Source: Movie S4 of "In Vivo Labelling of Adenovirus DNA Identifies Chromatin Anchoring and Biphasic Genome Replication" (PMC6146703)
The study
The authors put the ANCHOR3 DNA-tagging system into an adenovirus type 5 vector to follow viral genomes in living cells. The vector carries an Anch sequence and encodes OR3-GFP, a protein that binds and oligomerizes on Anch in double-stranded DNA.

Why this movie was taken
To film viral replication centers (RC) and viral genomes together. Human U2OS cells stably expressing mCherry-USP7, a cellular protein used as an RC marker, were infected with an excess of the replication-deficient tagged vector plus untagged replicative Ad5-ΔE3, which supplies the missing E1 function. Left: mCherry-USP7 (grey). Middle: merge, USP7 magenta and OR3-GFP green. Right: OR3-GFP (grey), labelled AdV genomes; OR3-GFP not bound to Anch can give diffuse signal. Wide-field, projection of 5 Z-sections, one frame per 20 min; the printed clock is hours:minutes after infection, 12:00 to 22:20. No scale bar given.

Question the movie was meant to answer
How do the USP7 and OR3-GFP signals in an infected cell change over time, and how are they arranged relative to each other?

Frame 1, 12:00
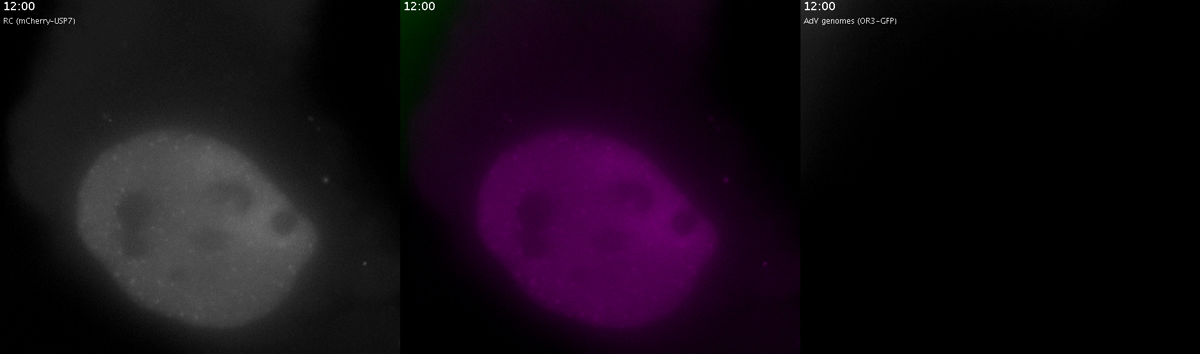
The system is the nucleus of a U2OS cell carrying two adenoviruses that depend on each other unequally. The untagged Ad5-ΔE3 supplies E1, whose E1A protein switches on the early genes. These include E2, which encodes the viral polymerase, the terminal protein primer and the single-strand DNA-binding protein (DBP). With that help the Anch-tagged vector can replicate too, but only its genomes can be labelled, and only where the Anch DNA is double-stranded. In other work, infected nuclei build replication centers where these proteins gather, and the host deubiquitinase USP7 moves into them in a pattern closely matching DBP [PMC3610741]. The movie asks when USP7 reorganizes, when labelled genomes appear, and whether the two coincide.

At 12 h this nucleus still looks pre-replicative. USP7 fills the nucleoplasm almost evenly and is excluded from several dark areas, probably nucleoli. Its many tiny puncta may be PML bodies, where a small pool of USP7 normally resides [PMC3031599], but no marker here confirms that; none resembles a large replication center. No OR3-GFP can be seen in the nucleus. This frame clips faint signal to black in both channels, however, so a little reporter or a few dim labelled genomes could be hidden, and the absence is only an upper limit. The haze at the field's edge grows brighter beyond this cell's border, so it probably comes from a neighbouring cell already expressing the vector.

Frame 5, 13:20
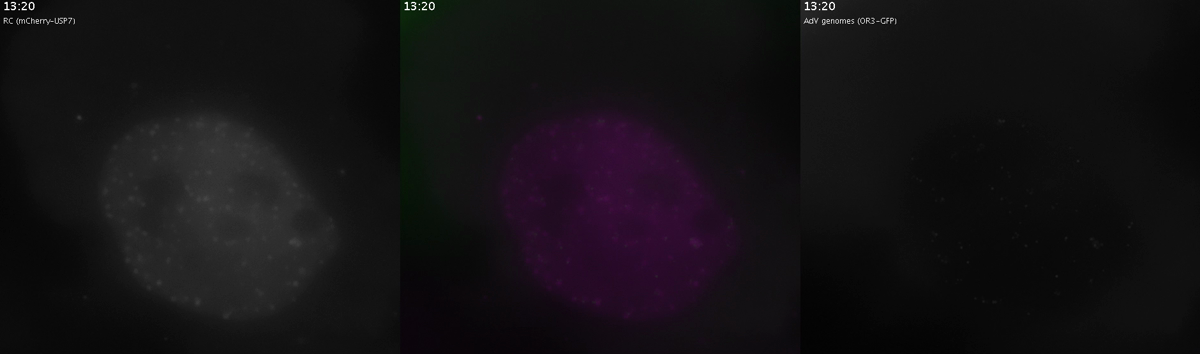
The nucleus now shows its first labelled viral genomes, and they appear where USP7 is beginning to gather. A handful of faint OR3-GFP specks is already detectable at 12:20, and they increase steadily to about sixty by 13:20, scattered through the nucleoplasm and along the nuclear edge. The vector's reporter has evidently reached a level where OR3-GFP can load onto double-stranded Anch DNA. The cell's own cytoplasm carries a faint OR3-GFP haze from 12:20, while the nucleus between specks stays darker, so unbound reporter is scarce in the nucleus rather than in the whole cell. The specks could be incoming genomes that have only now become visible or early replication products; their appearance alone does not prove synthesis.

Over the same frames USP7 puncta roughly double in number and become more distinct, most clearly from 13:00. By 13:20 about nine in ten OR3-GFP specks lie on or just beside a USP7 focus, although foci and their margins cover only about a third of the nucleus. The brightest focus, near the narrow nuclear tip, is one of them. Such close pairing suggests that the foci are nascent replication centers built at viral genomes, though some may be PML bodies that have captured genomes. The drop in diffuse USP7 at 12:20 comes with a change of black level in both channels, so it is a display change and not protein loss or bleaching.

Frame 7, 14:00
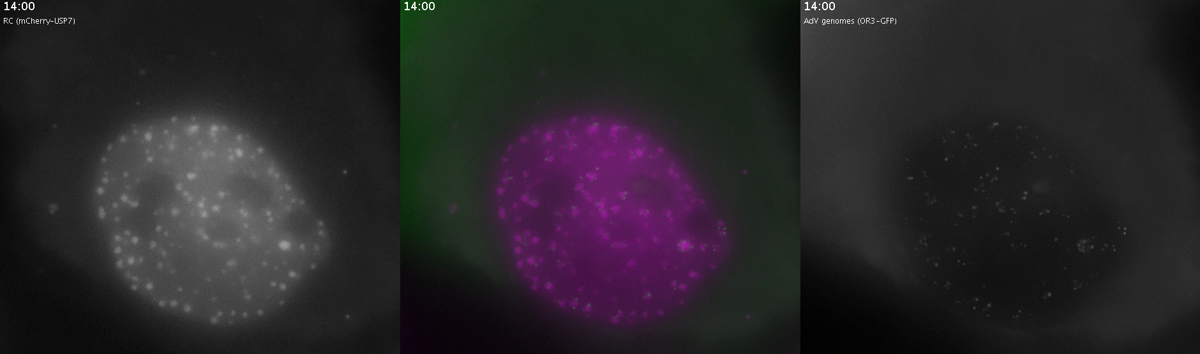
The nucleus is now turning USP7 puncta into what look like early replication centers, with labelled genomes gathering beside them. USP7 foci grow and stand out more from the nucleoplasm by 13:40, and by 14:00 many are broad spots, including a row along the nuclear edge. OR3-GFP specks also multiply, often as pairs or small groups touching a USP7 focus rather than filling it; over nine in ten still lie on or just beside one. The clearest case is near the narrow tip, where several specks crowd around and over the brightest USP7 focus. Adenovirus replicates by strand displacement, making single-stranded DNA that OR3 cannot bind, so double-stranded genomes may sit at the margin of these centers. Local clustering favours new copies, but increasing OR3-GFP loading onto existing genomes could contribute. One of the USP7-poor areas, probably a nucleolus, also holds a faint diffuse OR3-GFP patch, which is reporter in bulk and not individual genomes.

The sudden brightening at 14:00 lifts both channels and the cytoplasm together, so it is probably a display or illumination change, not synthesis.

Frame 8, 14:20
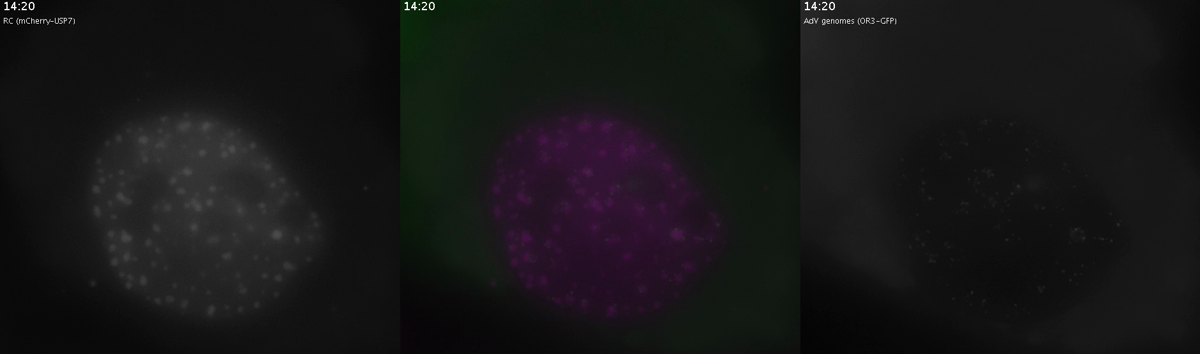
The early centers hold their arrangement over these 20 minutes, with no clear sign of a new stage. Once the nucleus's slight shift is taken into account, most USP7 foci can be matched one to one, including the row along the nuclear edge and the dominant focus near the narrow tip. USP7 is therefore held in lasting compartments rather than gathering in brief clusters, although individual molecules may still exchange with the nucleoplasm. Small differences in spacing between neighbouring foci could be local movement or a change in focus, so they do not establish fusion.

OR3-GFP specks still surround the tip focus in a small ring-like group. Its persistence strengthens the case that double-stranded labelled genomes sit around the USP7-rich body rather than throughout it, but does not show that they are being copied there.

Both channels and the background dim together, so this is not protein or genome loss, and it supports reading the 14:00 brightening as technical.

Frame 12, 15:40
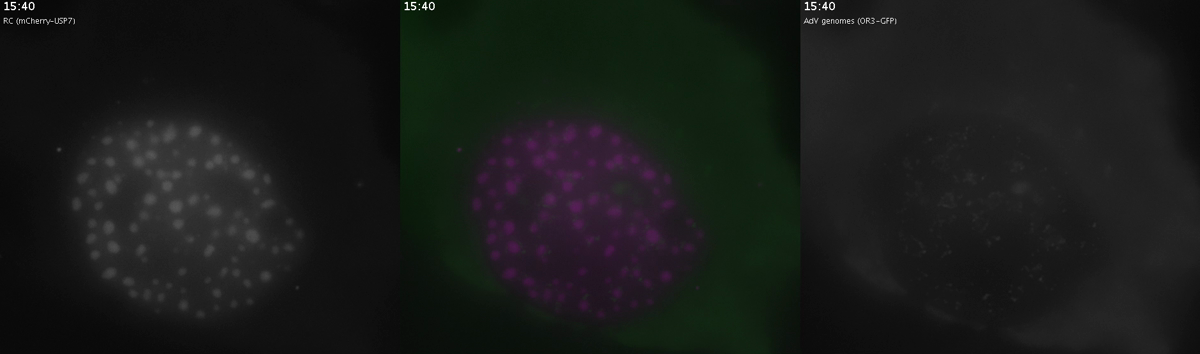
The infected nucleus is now building larger replication centers both by growth and by fusion. Many USP7 foci can be followed from 14:20 and become broader, rounder and brighter. Others disappear into neighbours: along the nuclear edge, a row of three small foci becomes a dumbbell at 14:40, one lumpy body at 15:00 and a smooth oval by 15:20, and a nearby string of edge foci condenses the same way. Resolvable foci therefore fall from about 120 to about 100 while the typical focus grows. Fusion followed by rounding within 20 to 40 minutes is what a liquid-like compartment would do, and DBP-rich replication centers fuse in this way in other work [PMC8473285]. Continued viral DNA and protein accumulation probably draws in more USP7 as well. Such growth favours replication centers over ordinary PML bodies.

OR3-GFP specks remain small, lying as groups and short arcs at the rims of the enlarging foci rather than swelling with them. Few now overlie the cores, which fits double-stranded genomes at the margins, though the tip ring is less distinct.

Diffuse OR3-GFP rises in the cytoplasm and now outlines the cell body, suggesting continued reporter production. The diffuse patch in one probable nucleolus persists.

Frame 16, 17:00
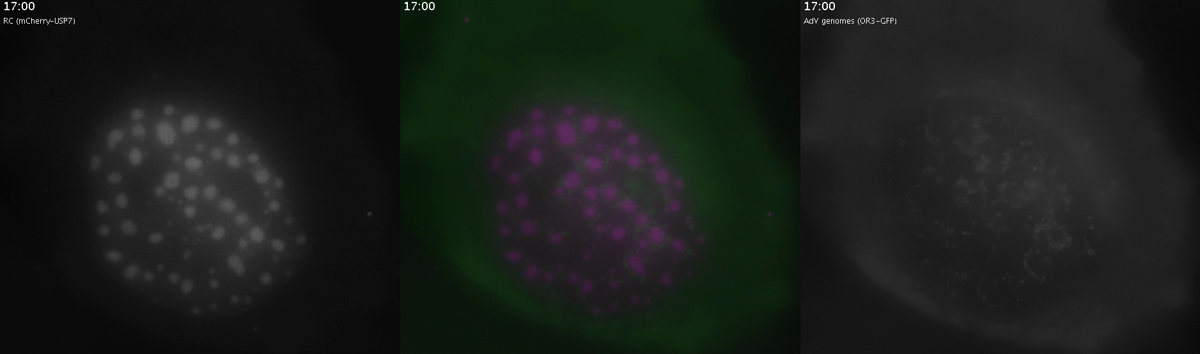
The replication centers go on fusing and growing, leaving fewer, larger USP7 bodies: the larger foci fall from about 80 at 15:40 to about 55 at 17:00. Near the nuclear edge opposite the narrow tip, small neighbours become an elongated body beside another at 16:00, are joined by 16:20, form one oval by 16:40 and round up by 17:00. That relaxation suggests viscous, liquid-like material, though shape alone cannot prove it. A few larger centers look slightly dimmer inside from 16:20. In other work USP7 and DBP together form rings in infected nuclei, and DBP can surround sites of double-stranded DNA [PMC3610741], so these may be centers starting to differentiate into a shell and an interior; this is tentative.

Labelled genomes become modestly more numerous and spread away from the centers, gathering into curved chains and clusters, especially in the central nucleus and toward the tip by 17:00. Nearly half now lie in the spaces between USP7 bodies, against about one in seven at 15:40. This fits double-stranded products building up outside the centers, although greater OR3-GFP supply could add to it. The jump in OR3-GFP at 16:00 lifts the whole cell and reverses by 16:20, so it is probably technical. The nucleus has also begun to turn steadily within the cell, by about 10° over these 80 minutes, carrying the bodies with it.

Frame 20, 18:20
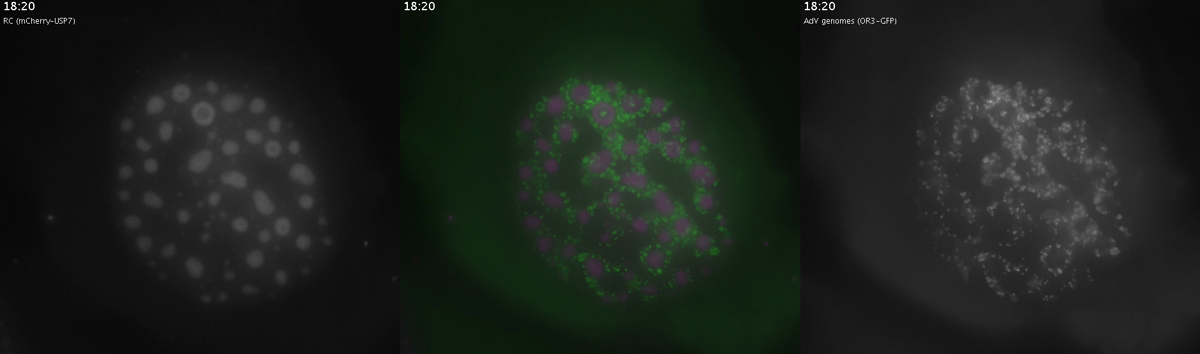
The infected nucleus moves into abundant accumulation of labelled genomes while its replication centers remodel. OR3-GFP specks multiply gradually through 18:00, then brighten sharply by 18:20. The cytoplasmic haze does not brighten with them, so a display change is unlikely to explain it. Better focus may sharpen the specks, but it would not raise the total nuclear signal, which also climbs. New double-stranded genomes, probably copied in growing numbers, are the likeliest source, with added OR3-GFP loading also possible. The specks now form beaded rings around many USP7 bodies, the clearest one developing from an arc at 17:00. This strengthens the case that products collect at the margins.

Some centers hollow out: the large body near the nuclear edge opposite the tip, itself the product of the earlier fusion, has a faintly dim core by 17:40 and a distinct USP7 shell from 18:00. DBP makes similar rings with newly copied viral DNA inside them in other work [PMC8473285], and USP7 follows the DBP pattern [PMC3610741], so the shell probably contains both proteins around viral DNA; DBP is not labelled here. An OR3-GFP speck sits in that hollow from 18:00, although in projection it could lie above or below. Other bodies keep merging into ovals, and the nucleus keeps turning at about 2 to 3° per frame.

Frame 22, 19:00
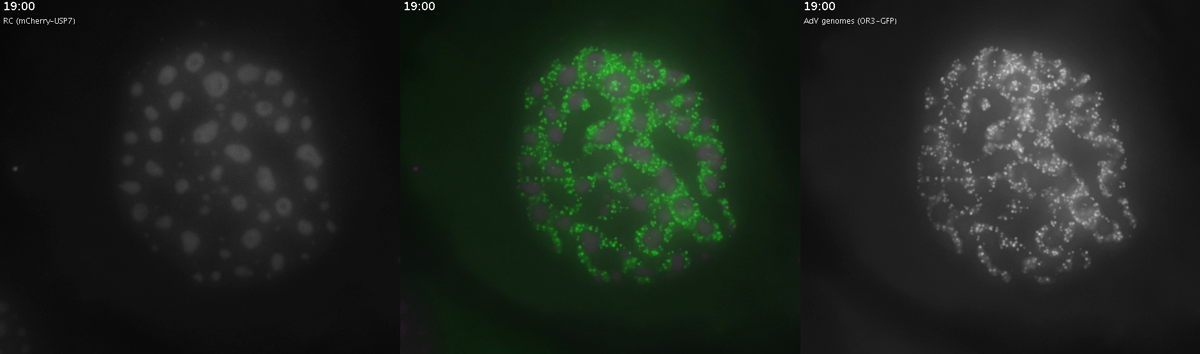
The infected nucleus keeps accumulating labelled double-stranded genomes, at its fastest pace so far, while its replication centers hold their relative places. OR3-GFP specks become more distinct at 18:40 and brighter still by 19:00, filling in the beaded rings and chains around USP7 bodies. Sharper focus helps the first step, but nuclear signal doubles its excess over the cytoplasm in these 40 minutes while the cytoplasmic haze hardly changes. Continued genome synthesis, with OR3-GFP loading onto the new Anch sites, is the likeliest cause. Brighter nuclear haze could be unbound OR3-GFP or out-of-focus genomes. The large USP7-poor areas, probably nucleoli, stay almost free of labelled genomes.

The hollow center near the nuclear edge opposite the tip now shows a small cluster of specks within its outline, in both frames, and a few neighbouring bodies have one or several central specks too. That persistence makes genomes lodged inside more plausible than chance overlap, though projection still prevents certainty. The large shell looks less crisp than at 18:20 because its core is no longer dimmer than its wall on average, which could be focus.

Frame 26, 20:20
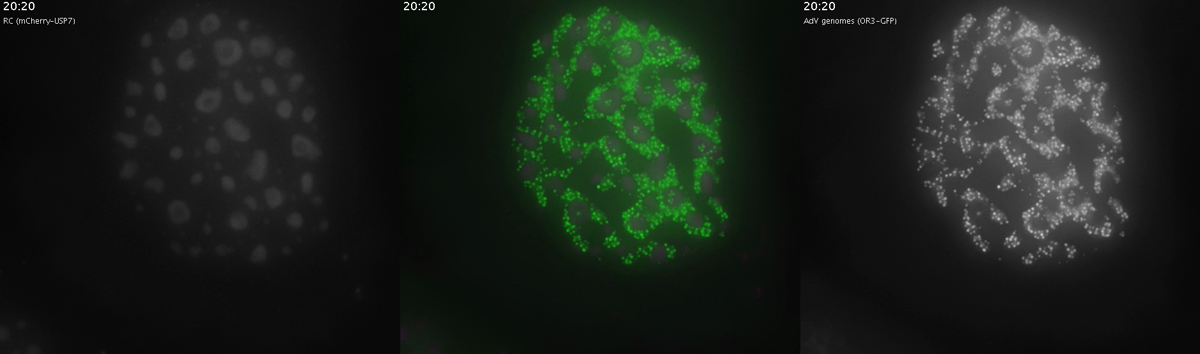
The infected nucleus is now turning solid replication centers into shells with labelled genomes inside. At 19:00 only a few USP7 bodies hold central specks. By 20:20 several more do, including the elongated central body, while the large body near the edge opposite the tip expands and its inner cluster opens into a small ring, seated off-center so that the USP7 shell is thicker on one side. A nearly speck-free USP7 band separates this inner group from the crowd outside. Such repeated centering makes chance overlap in projection unlikely. Products are probably trapped or made double-stranded within, but the movie cannot tell which.

Outside, genome rims thicken into layers filling the gaps between centers, fitting continued synthesis with OR3-GFP loading, although total nuclear OR3-GFP now rises much more slowly than between 18:00 and 19:00. A tight OR3-GFP rosette beside the large body surrounds no USP7 at all, so genomes can also ring something unlabelled. The areas without labelled genomes look irregular and interconnected, so some may be host chromatin rather than nucleoli. Cytoplasmic OR3-GFP haze falls, possibly through nuclear binding, although display could contribute.

The nucleus itself is enlarging: the spacing between USP7 bodies widens together with the nuclear outline, which now encloses about a quarter more area than at 12:00. It has meanwhile turned roughly another 10°.

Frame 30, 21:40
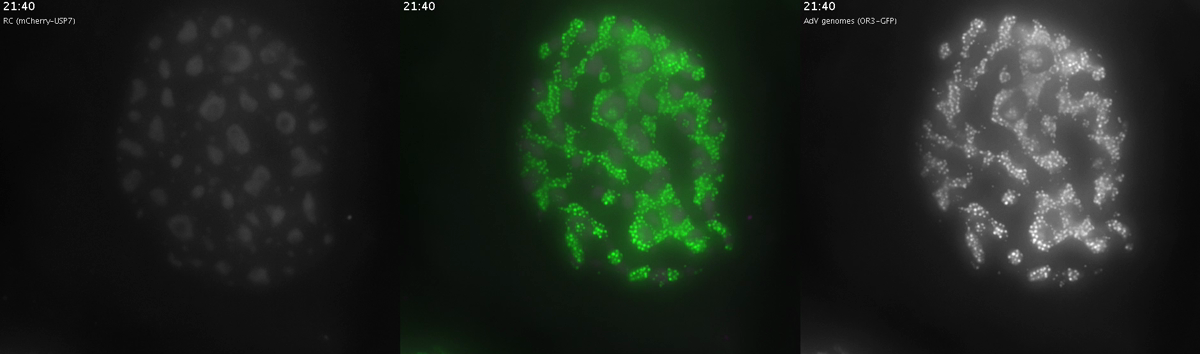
The infected nucleus is now gathering its labelled genomes into dense islands beside and around replication centers that stay in place. Toward the narrow tip, loose strings of OR3-GFP specks at 20:20 draw into compact ovals by 21:00, and elsewhere rims merge into thick walls. Nuclear OR3-GFP keeps brightening to 21:40, so genome production or OR3-GFP loading probably continues alongside compaction. The islands are probably virus-induced post-replication (ViPR) bodies, where copied genomes gather with core protein VII and nucleolar proteins outside the replication foci [PMC11448090]. No marker for them is present here, but in the study's companion movie of another cell the ViPR-body marker Mybbp1A comes to coincide with the late OR3-GFP clusters.

USP7 bodies persist, many as shells, and some look more angular, perhaps squeezed by neighbouring genomes. Hollowing still spreads: a body beside the large area without labelled genomes is nearly solid at 21:00 and a clear ring with specks inside by 21:40. The large body opposite the tip becomes lopsided, its USP7 thick on one side and faint on the other. Inside the elongated central body, the inner specks drift to one margin until they blur into the rim, which suggests that enclosed genomes can rejoin the outside, although projection makes this uncertain. The growing haze opposite the tip, where specks also soften, is probably partly out-of-focus genomes rather than only unbound OR3-GFP.

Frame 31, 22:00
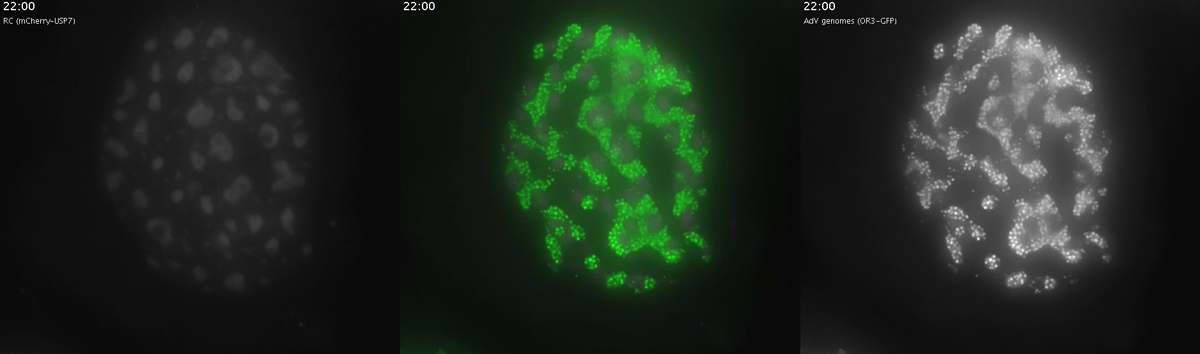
The infected nucleus turns again, by about 4 to 5° after an hour or more with little rotation, while its replication centers and genome islands keep their overall pattern. USP7 bodies and OR3-GFP islands shift together, with nuclear sides moving in different directions, as expected for rotation rather than simple drift. The compartments therefore seem mechanically coupled, probably because crowding or surrounding chromatin holds them in place. This resumes the slow turning that has carried the nucleus round by roughly 50° since 12:20.

Some USP7 shells are meanwhile thinning on one side. The ring beside the large area without labelled genomes was closed at 21:40 and now has a weak wall, the hollow body at the nuclear flank has a similar thin side, and the elongated central body shows a notch filled by genomes. The large body opposite the tip keeps its USP7 mostly as a thick crescent, with its inner genomes blurring toward the neighbouring haze. Centers that had enclosed genomes may thus be opening, though the weak sides face in roughly similar directions, so tilt of the nucleus could contribute. The flank body and the rounded central one still keep separate inner genome groups.

Overall OR3-GFP shows no clear gain, so this interval gives little new evidence for synthesis.

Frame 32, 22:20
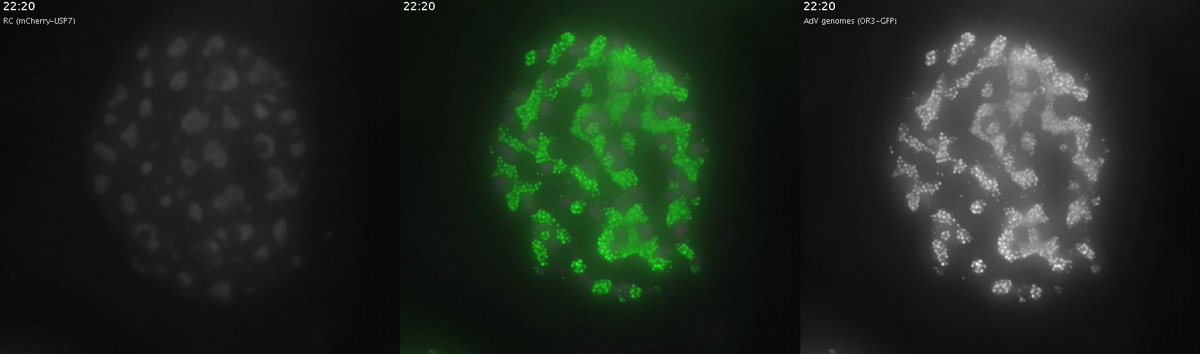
The infected nucleus ends the movie still turning slowly, with no visible rupture, while several of its USP7 shells stand open. The ring beside the large area without labelled genomes is now a C, the hollow body at the nuclear flank is a hook-shaped arc, and the large body opposite the tip is a one-sided crescent. The openings became visible over only 40 minutes, so USP7 may be leaving or rearranging on one side, perhaps where enclosed and outside genomes meet; tilt could exaggerate it. The inner genome groups of the ring and the flank body nevertheless stay as compact clusters within the arc. Whatever holds them together is therefore not only a closed USP7 wall.

USP7 bodies and OR3-GFP islands again move together, continuing the rotation, while specks within islands change neighbours.

Labelled double-stranded genomes thus finish mostly beside, around or within hollows of USP7-rich centers rather than mixed with them. Untagged Ad5-ΔE3 and single-stranded DNA are invisible here, so areas without OR3-GFP may still hold viral DNA. Which genomes are being packaged also cannot be told.

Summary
The untagged virus supplies E1, allowing the Anch vector to replicate. OR3-GFP then labels the vector's double-stranded genomes, while USP7 gathers in probable replication centers. At 12:00 USP7 is nearly even through the nucleoplasm and no labelled genomes can be seen, though that frame hides faint signal. A few OR3-GFP specks are present by 12:20, and by 13:20 about nine in ten lie on or beside a growing USP7 focus. From 14:40 onward foci fuse and round up as well as grow, suggesting liquid-like material; larger foci fall from about 90 at 14:20 to about 55 at 17:00. Labelled genomes increase most steeply between 18:00 and 19:00, most likely by synthesis plus OR3-GFP loading, first as beaded rims and then as layers between centers. From 18:00 several USP7 bodies hollow into shells, some with genomes inside. From 20:20 to 21:40 the genomes condense into islands, and by 22:20 some shells have opened into crescents. The nucleus turns by about 55° over the movie and enlarges, without visible rupture.

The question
The movie answers this clearly for one cell. USP7 goes from diffuse (12:00) to many foci (14:20), then to fewer, larger bodies (17:00), shells (18:20 to 21:40) and some open crescents (22:20). OR3-GFP goes from undetected to sparse specks (14:20), rings (18:20), crowded layers (20:20) and dense islands (22:20). Their arrangement also changes. Early specks sit on or against USP7 foci; from about 17:00 nearly half lie in the spaces between, and the two signals increasingly exclude each other, apart from genomes within hollows. The study's companion movie suggests where the genomes go: in another cell, late OR3-GFP clusters coincide with the ViPR-body marker Mybbp1A, which fits transfer of copied genomes from replication foci to post-replication bodies [PMC11448090]. The movie only partly answers what this means for replication. It has no marker for DNA synthesis or single-stranded DNA, untagged genomes are invisible, and growing reporter supply may contribute. Projection blurs inside versus above, and display jumps at 12:20, 14:00 and 16:00 limit intensity comparisons.

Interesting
Labelled genomes persist inside some USP7 shells (clear at 20:20), and some of these shells open by 22:20. USP7 follows the DNA-binding protein DBP in other work [PMC3610741], and DBP forms rings with newly copied DNA inside [PMC8473285], so the hollows may be synthesis sites; alternatively, products are trapped there. I am fairly confident of their position, less so of the opening, and not of the cause. Confocal stacks with DBP staining and a short nucleotide pulse would test both.

Late genomes condense into islands that leave large nuclear areas free of them (22:20), yet many remain separate specks. Post-replication bodies built with protein VII and nucleolar proteins could hold them together, or host chromatin could confine them. I am confident of the clustering and moderately so of the ViPR identity. Imaging Mybbp1A, USP7 and OR3-GFP together, with host histone staining, would separate these.

The nucleus loses its narrow tip and enlarges: its outline covers about a quarter more area at 20:20 and roughly 40% more at 22:20 than at 12:00. Spacing between USP7 bodies widens with it between 17:00 and 22:20, so this is not merely a blurred edge. Viral contents may swell it, or weakening of the lamina or cytoskeleton may let it flatten and relax. I am confident of the larger projected area but not of a larger volume. Volume measurements with a lamin marker, with and without a replication inhibitor, would test this.

